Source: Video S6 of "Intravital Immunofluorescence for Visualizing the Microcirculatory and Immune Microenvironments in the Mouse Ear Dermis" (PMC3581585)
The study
The authors surgically expose the dorsal ear dermis of living, anaesthetised mice (BALB/c unless otherwise noted), apply antibodies directly to the live tissue, and image it with a wide-field fluorescence stereomicroscope to follow tissue structures, vessel function and immune cells.

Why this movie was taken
It follows the secondary-antibody step of the live staining protocol. The tissue had already been given a rabbit primary antibody against Lyve1, a marker of initial lymphatic vessels. A secondary antibody (donkey anti-rabbit Alexa 488, green) was then applied, and imaging started about 2 min later. There is one panel and one colour channel; green shows the secondary antibody, wherever it is, plus any background fluorescence. Images are wide-field, without optical sectioning. The printed clock is time of day, running from 15:52:29 to 16:10:28 (about 18 min; 192 frames, so about 5.6 s apart if evenly spaced). Scale bar 100 µm. The dark structures are not labelled in the frames or identified in the caption.

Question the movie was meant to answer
How does the green signal in the live dermis behave over time after the secondary antibody is applied, and where?

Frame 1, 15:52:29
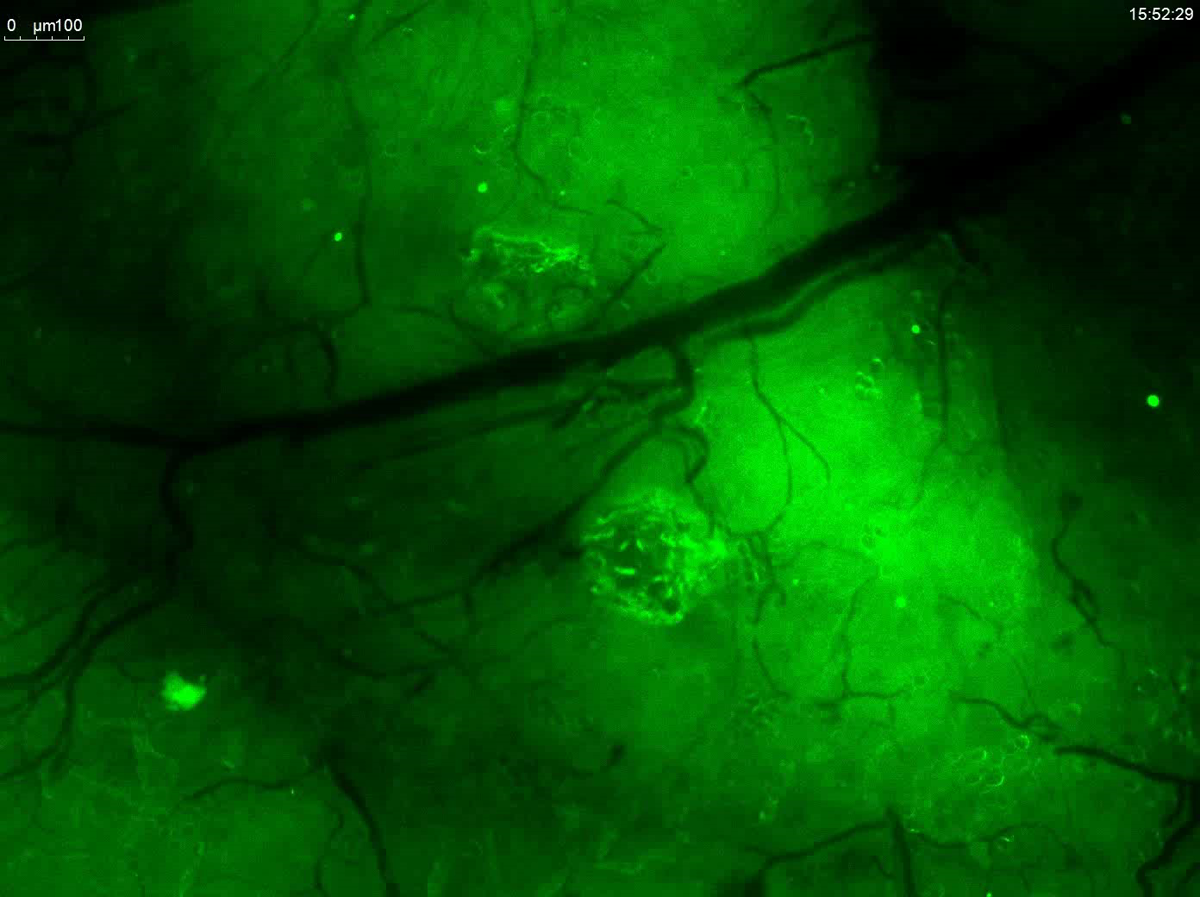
The exposed ear dermis is a living collagen matrix supplied by blood vessels and drained by initial lymphatics, blind-ended capillaries whose loosely joined endothelial cells take up interstitial fluid, macromolecules and immune cells. Those endothelial cells carry Lyve1, as do some dermal macrophages in other studies. Rabbit anti-Lyve1 should already be on accessible Lyve1, so the experiment now asks where the fluorescent anti-rabbit antibody goes, and whether it accumulates on lymphatic walls above the unbound pool.

About 2 min after application, the tissue is probably still dominated by unbound or loosely held antibody plus autofluorescence: a diffuse, uneven haze fills the dermis, and no continuous lymphatic network stands out. The unevenness could reflect antibody access, tissue thickness or illumination, and wide-field imaging sums signal from different depths.

The branching dark tree, from a trunk tens of micrometres wide down to fine twigs, is most likely blood vessels, whose haemoglobin absorbs light and whose lumens seem to hold little antibody. Two fibrous patches, the clearer about 150 µm across, are already bright. They may be disrupted matrix or structures around hair follicles that trap antibody; their early signal alone does not show Lyve1 binding. Faint ring-like outlines elsewhere could be cell borders, perhaps adipocytes.

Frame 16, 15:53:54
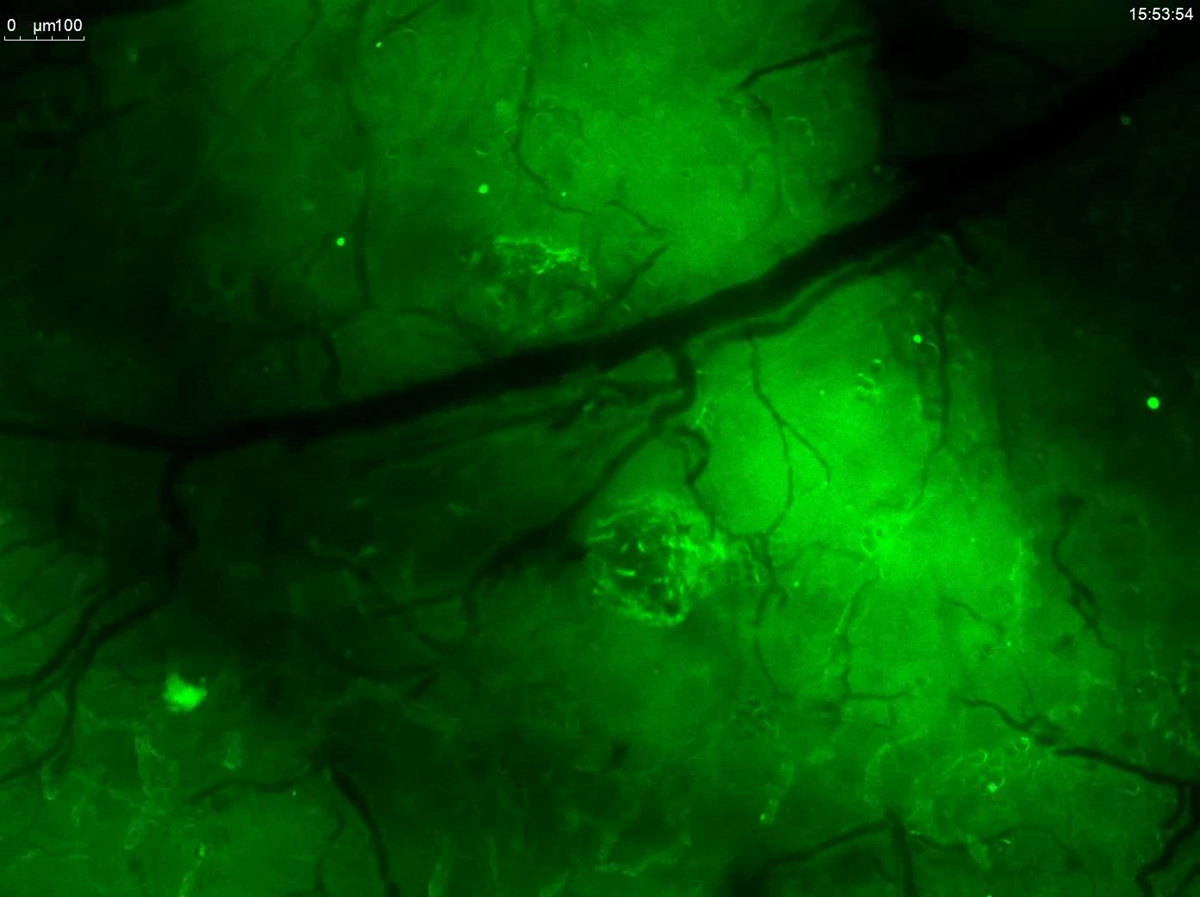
The secondary antibody is beginning to concentrate on discrete structures, as expected if it is finding primary antibody already bound to Lyve1. Short, tube-like segments, roughly 15-30 µm wide, sharpen in the dermis on the side away from the large vessel trunk, and a fainter line strengthens along the edge of the brightest haze. Their outlines were barely visible before and strengthened gradually over these 85 s. Their width and their separation from most of the dark vessels fit initial lymphatic walls, though they are still broken pieces, probably because antibody reaches some stretches sooner than others.

Meanwhile the diffuse haze dims, by about 6% where it is brightest and by 10-14% over much of the remaining dermis, which could reflect loss of unbound antibody, photobleaching or both. The fibrous patches fade by about 12-14% along with it, so they behave like loosely held or nonspecific signal rather than like the segments.

One bright particle glides about 250 µm in a nearly straight line, roughly 3 µm/s. That is far faster than leukocytes usually crawl, so it is probably carried by fluid over the tissue.

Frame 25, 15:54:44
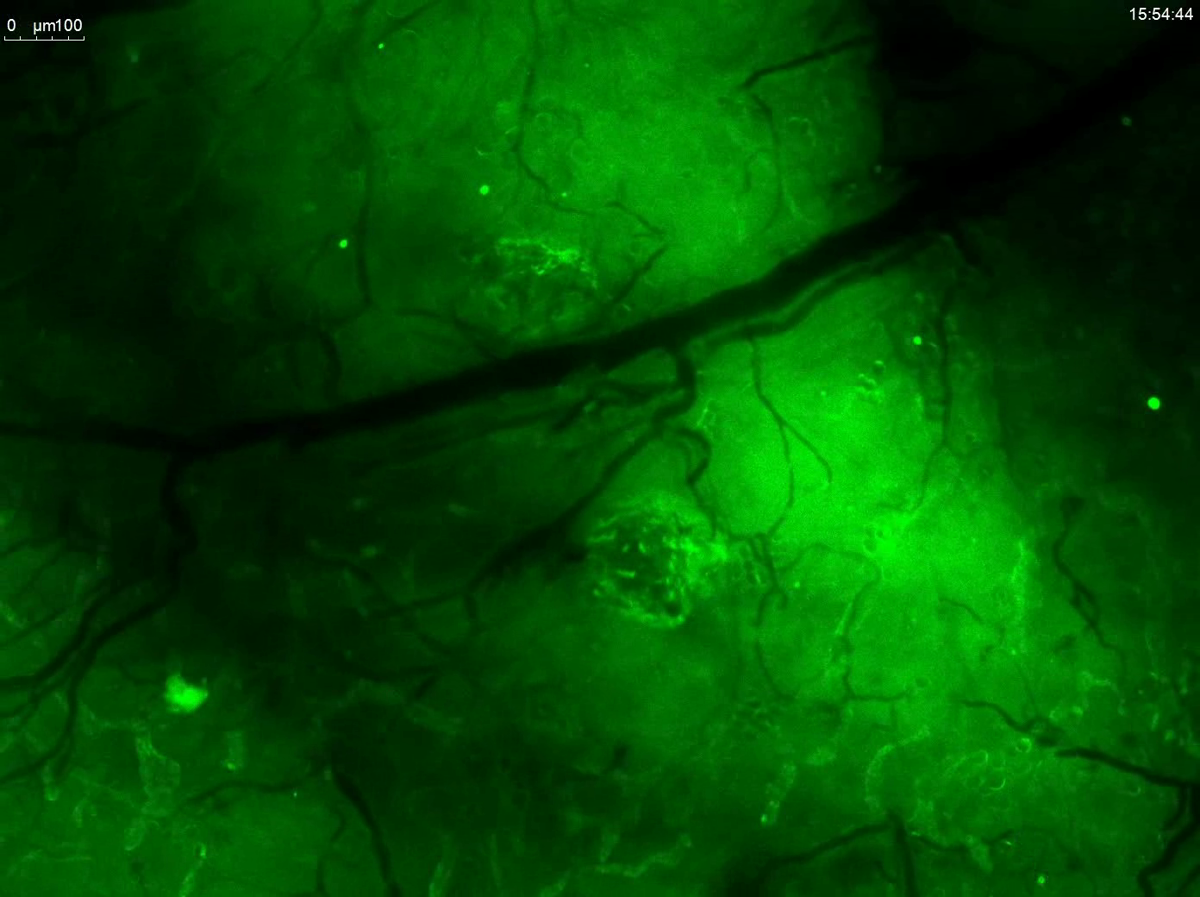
The secondary antibody keeps building up on the likely lymphatic walls, and the stained pieces are starting to join into a network. In the dermis farthest from the large vessel trunk, one segment now reads as a branching tube with brighter, speckled margins, and its neighbours gain contrast. Short, faint pieces are also becoming visible in the dim tissue nearer the trunk. Margins brighter than the centre are what antibody on endothelial walls should give, rather than dye filling a lumen. The patchiness could come from uneven antibody access or uneven Lyve1 between cells.

The selectivity supports binding to anti-Lyve1: the fibrous patches fade by about 3% while the walls gain, the dark vessels gain no comparable wall signal, and the brightest haze is nearly steady. Without a no-primary control in this movie, that remains an inference.

What is probably the same bright particle drifts about 130 µm farther at nearly its earlier speed, which still fits passive transport in surface fluid.

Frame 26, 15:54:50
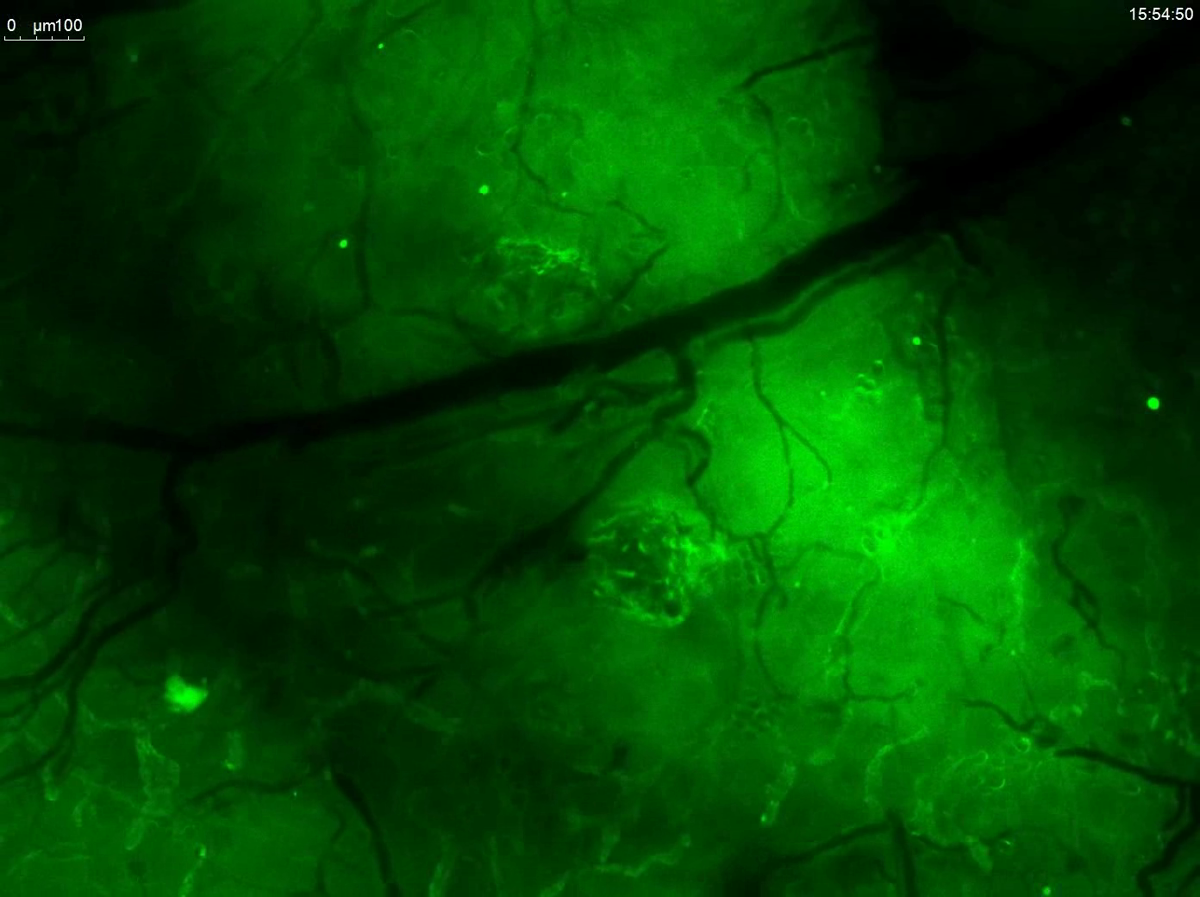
The antibody-binding state cannot be seen to change in these 6 s. The likely lymphatic segments keep their positions, widths and speckled margins, with no clear new join or branch. The brightest haze, the fibrous patches and the dim dermis across the trunk all lose about 2-4% of their signal together, in a single frame step. Washout, binding and bleaching would not act so abruptly or so evenly on bound and unbound antibody alike, so this is most likely a flicker in illumination or exposure. Small differences in how sharply individual lines stand out, including the faint tubular line near the small dark vessel beyond the brightest dermis, should not be counted as new Lyve1 staining unless they keep gaining signal.

The small drifting particle, now at the edge of the tissue farthest from the trunk, moves about 15 µm, close to its earlier speed, while the larger bright particles stay put. Fluid probably still moves over the dermis, carrying loose material past particles that are stuck.

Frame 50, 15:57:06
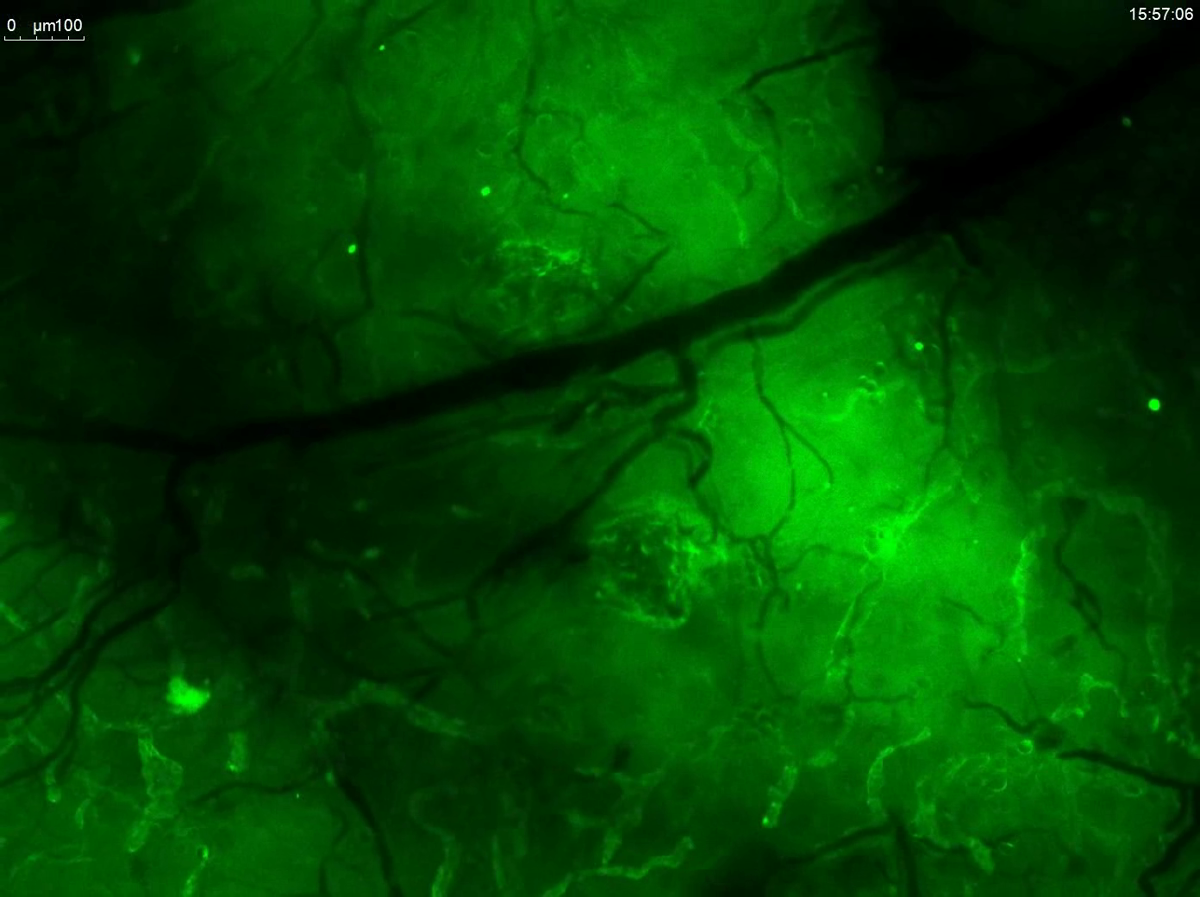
The secondary antibody keeps accumulating on the likely lymphatic walls, and its reach is widening. The faint tube beside the small dark vessel beyond the brightest dermis gains signal steadily over these 136 s and now reads as an arch roughly 25 µm wide. It therefore passes the test set in the last note: a flicker does not explain it. A branched tube nearer the trunk and a line slanting through the brightest haze also emerge, and short segments appear on the trunk's other side.

The signal rises gradually along fixed paths, without a front travelling inside the tubes, which favours antibody binding to walls over dye flowing through lumens. Late-appearing stretches probably lie deeper or behind denser collagen, where IgG must diffuse farther, or carry less Lyve1.

The haze over the brightest dermis falls by about 4%, and the larger fibrous patch fades by about 9%, so the gain is selective and the patch is losing signal faster than the tissue around the tubes. One strip hugs a dark vessel; it could be an adjacent lymphatic or perivascular Lyve1-positive macrophages.

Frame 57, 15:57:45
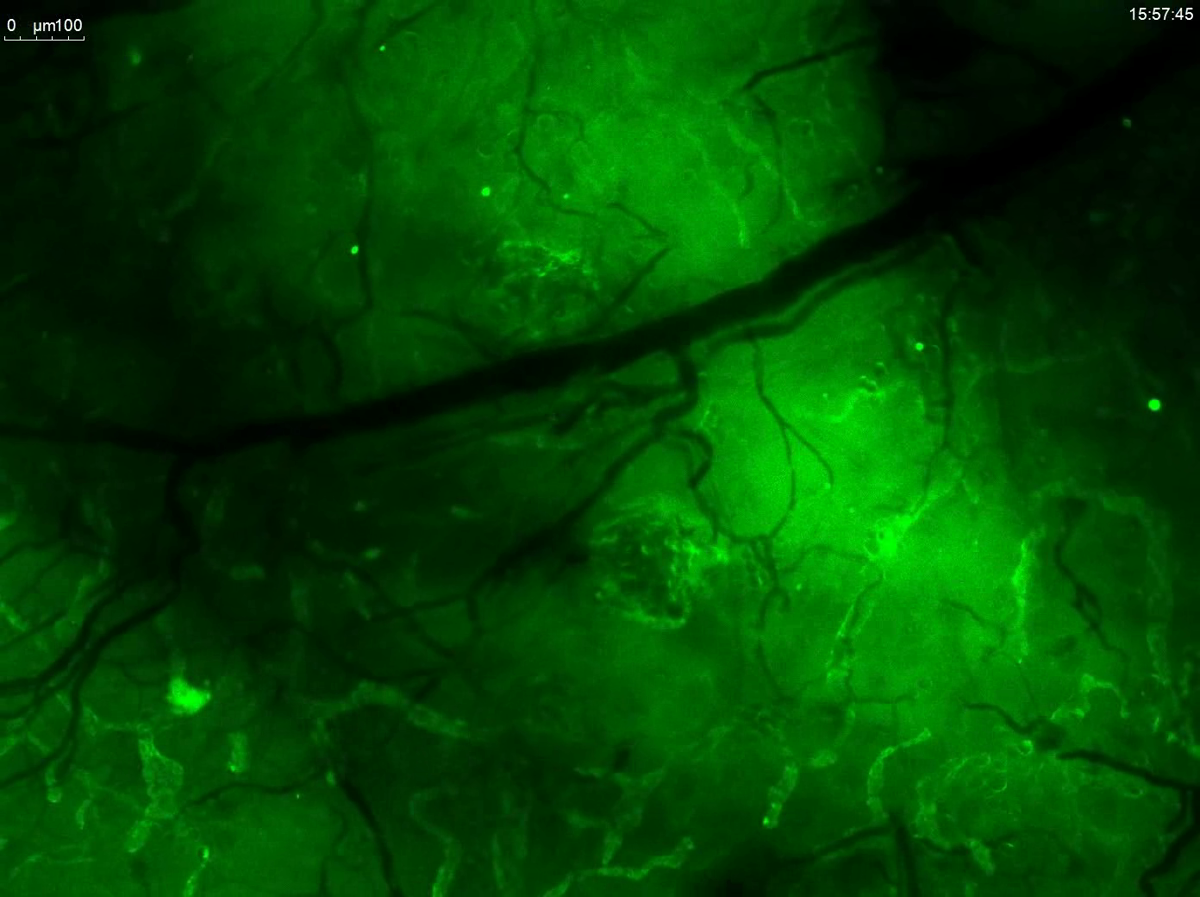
The secondary antibody is loading onto walls it has already reached at a good pace, rather than spreading into new territory. Over these 39 s the arch and the branched tube farthest from the trunk keep their paths and speckled margins, yet their contrast over the adjacent dermis grows by roughly 10-20%. For the branched tube, this is faster than in the preceding two minutes. On the far side of the trunk, a thin strip beside a small dark vessel becomes traceable over a longer stretch, and nearby short, curved pieces stand out slightly better, probably as binding continues at sites that antibody reaches late.

The haze over the brightest dermis changes little apart from brief flicker, and away from it the walls themselves become brighter, so a falling background cannot account for most of the gain. The larger fibrous patch fades by about 2%, and the dark vessels still lack a general wall signal. The larger bright particles remain essentially in place, consistent with debris stuck to the tissue.

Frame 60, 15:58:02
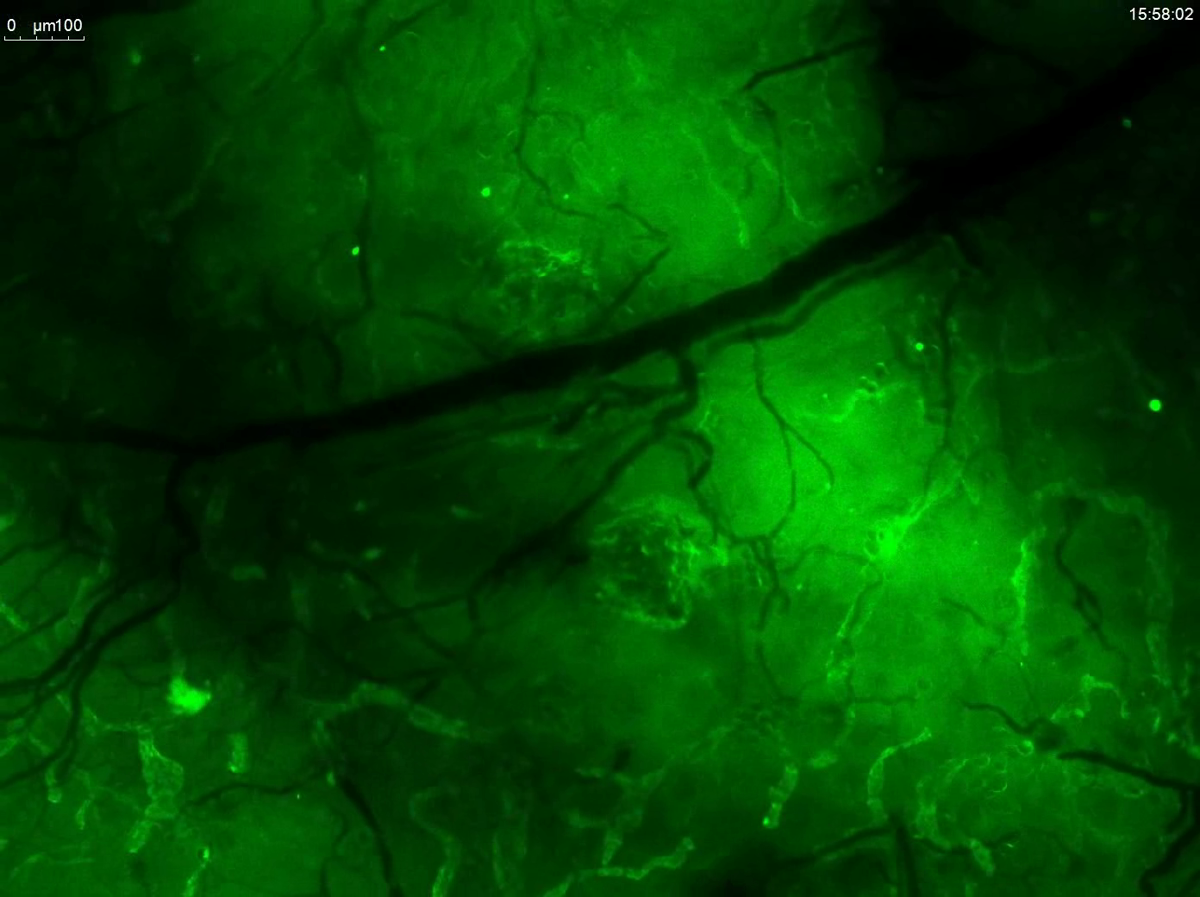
The secondary antibody probably keeps binding over these 17 s, although the step is small enough to be easy to miss. The arch, the branched tubes farthest from the trunk and the thin strip beside a small vessel on the trunk's far side keep their paths and speckled margins, with no new joins. Their contrast over the adjacent dermis grows by a few per cent along the arch's limb and by up to about 10% on the branched tube, in line with the minute before. The strip's persistence makes a passing fluctuation a less likely explanation for its recent appearance, though it does not show whether the strip is a lymphatic or a row of perivascular macrophages.

Fixed paths with slowly rising signal are what secondary antibody held by anti-Lyve1 on anchored endothelial cells should give: dye moving through lumens would probably shift visibly over this time. The haze in the brightest dermis flickers slightly without a clear trend, so neither washout nor bleaching can be read from this interval. The dark vessels also keep their course and calibre, with no sign of marked constriction or dilation.

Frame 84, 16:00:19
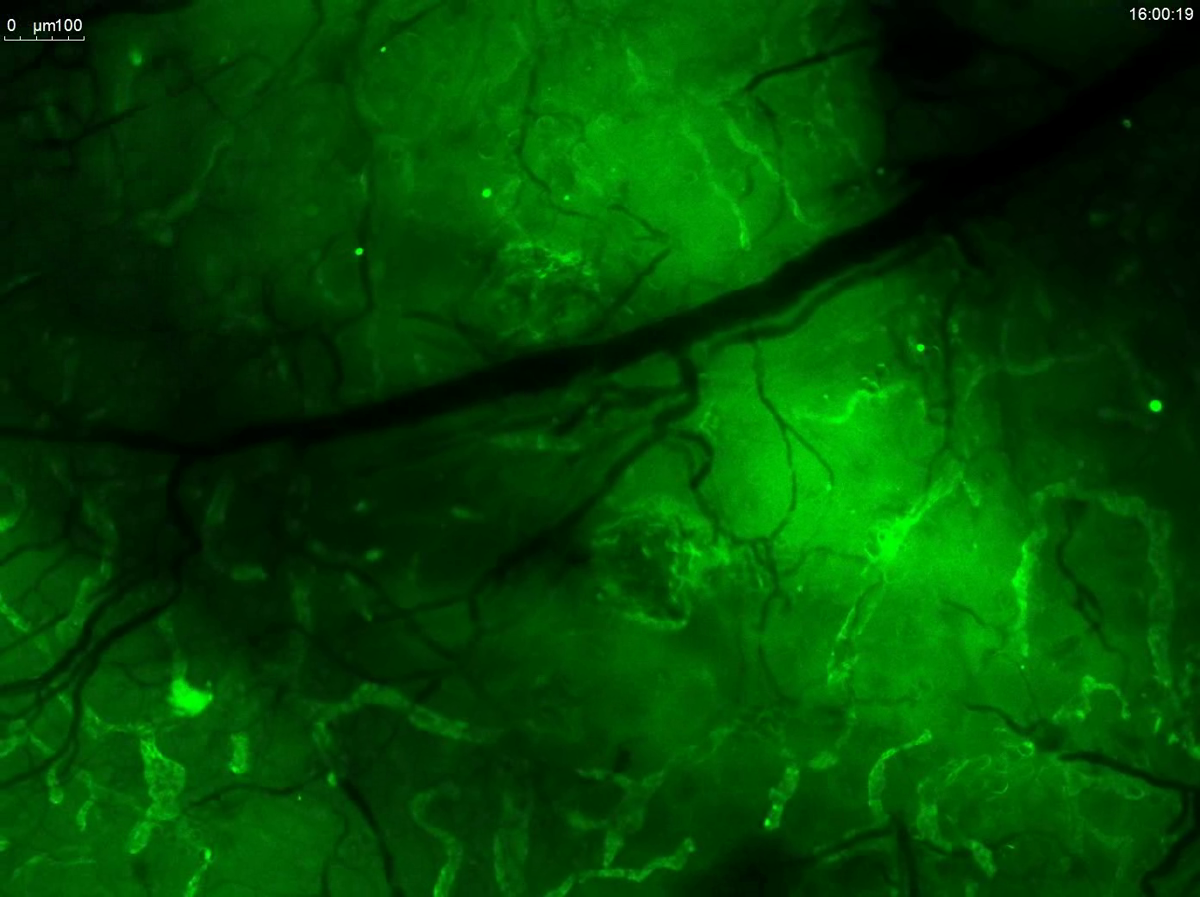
The secondary antibody is still accumulating on the likely lymphatic walls about 10 min after application. The arch gains signal gradually along both limbs and now stands out as a nearly continuous, speckle-walled tube. The short pieces in the brightest dermis link into a wavy line, while two strips across the trunk become stronger and longer.

Fainter tubes also emerge in the dim tissue beside the trunk's branches and in the dimmest dermis across the trunk. These late sites probably lie deeper or behind denser matrix that slows IgG diffusion. In the dimmest dermis, however, the diffuse signal rises by about a third and small dark vessels sharpen at the same time. Antibody may be entering this tissue, but a change in tissue height or overlying fluid would brighten and sharpen everything there at once, so not all of that gain is binding.

The haze over the brightest dermis falls by about 4% and the fibrous patches fade by about 5-7%, so walls brighten against a stable or declining background. This favours retention by bound anti-Lyve1, although falling haze also adds contrast.

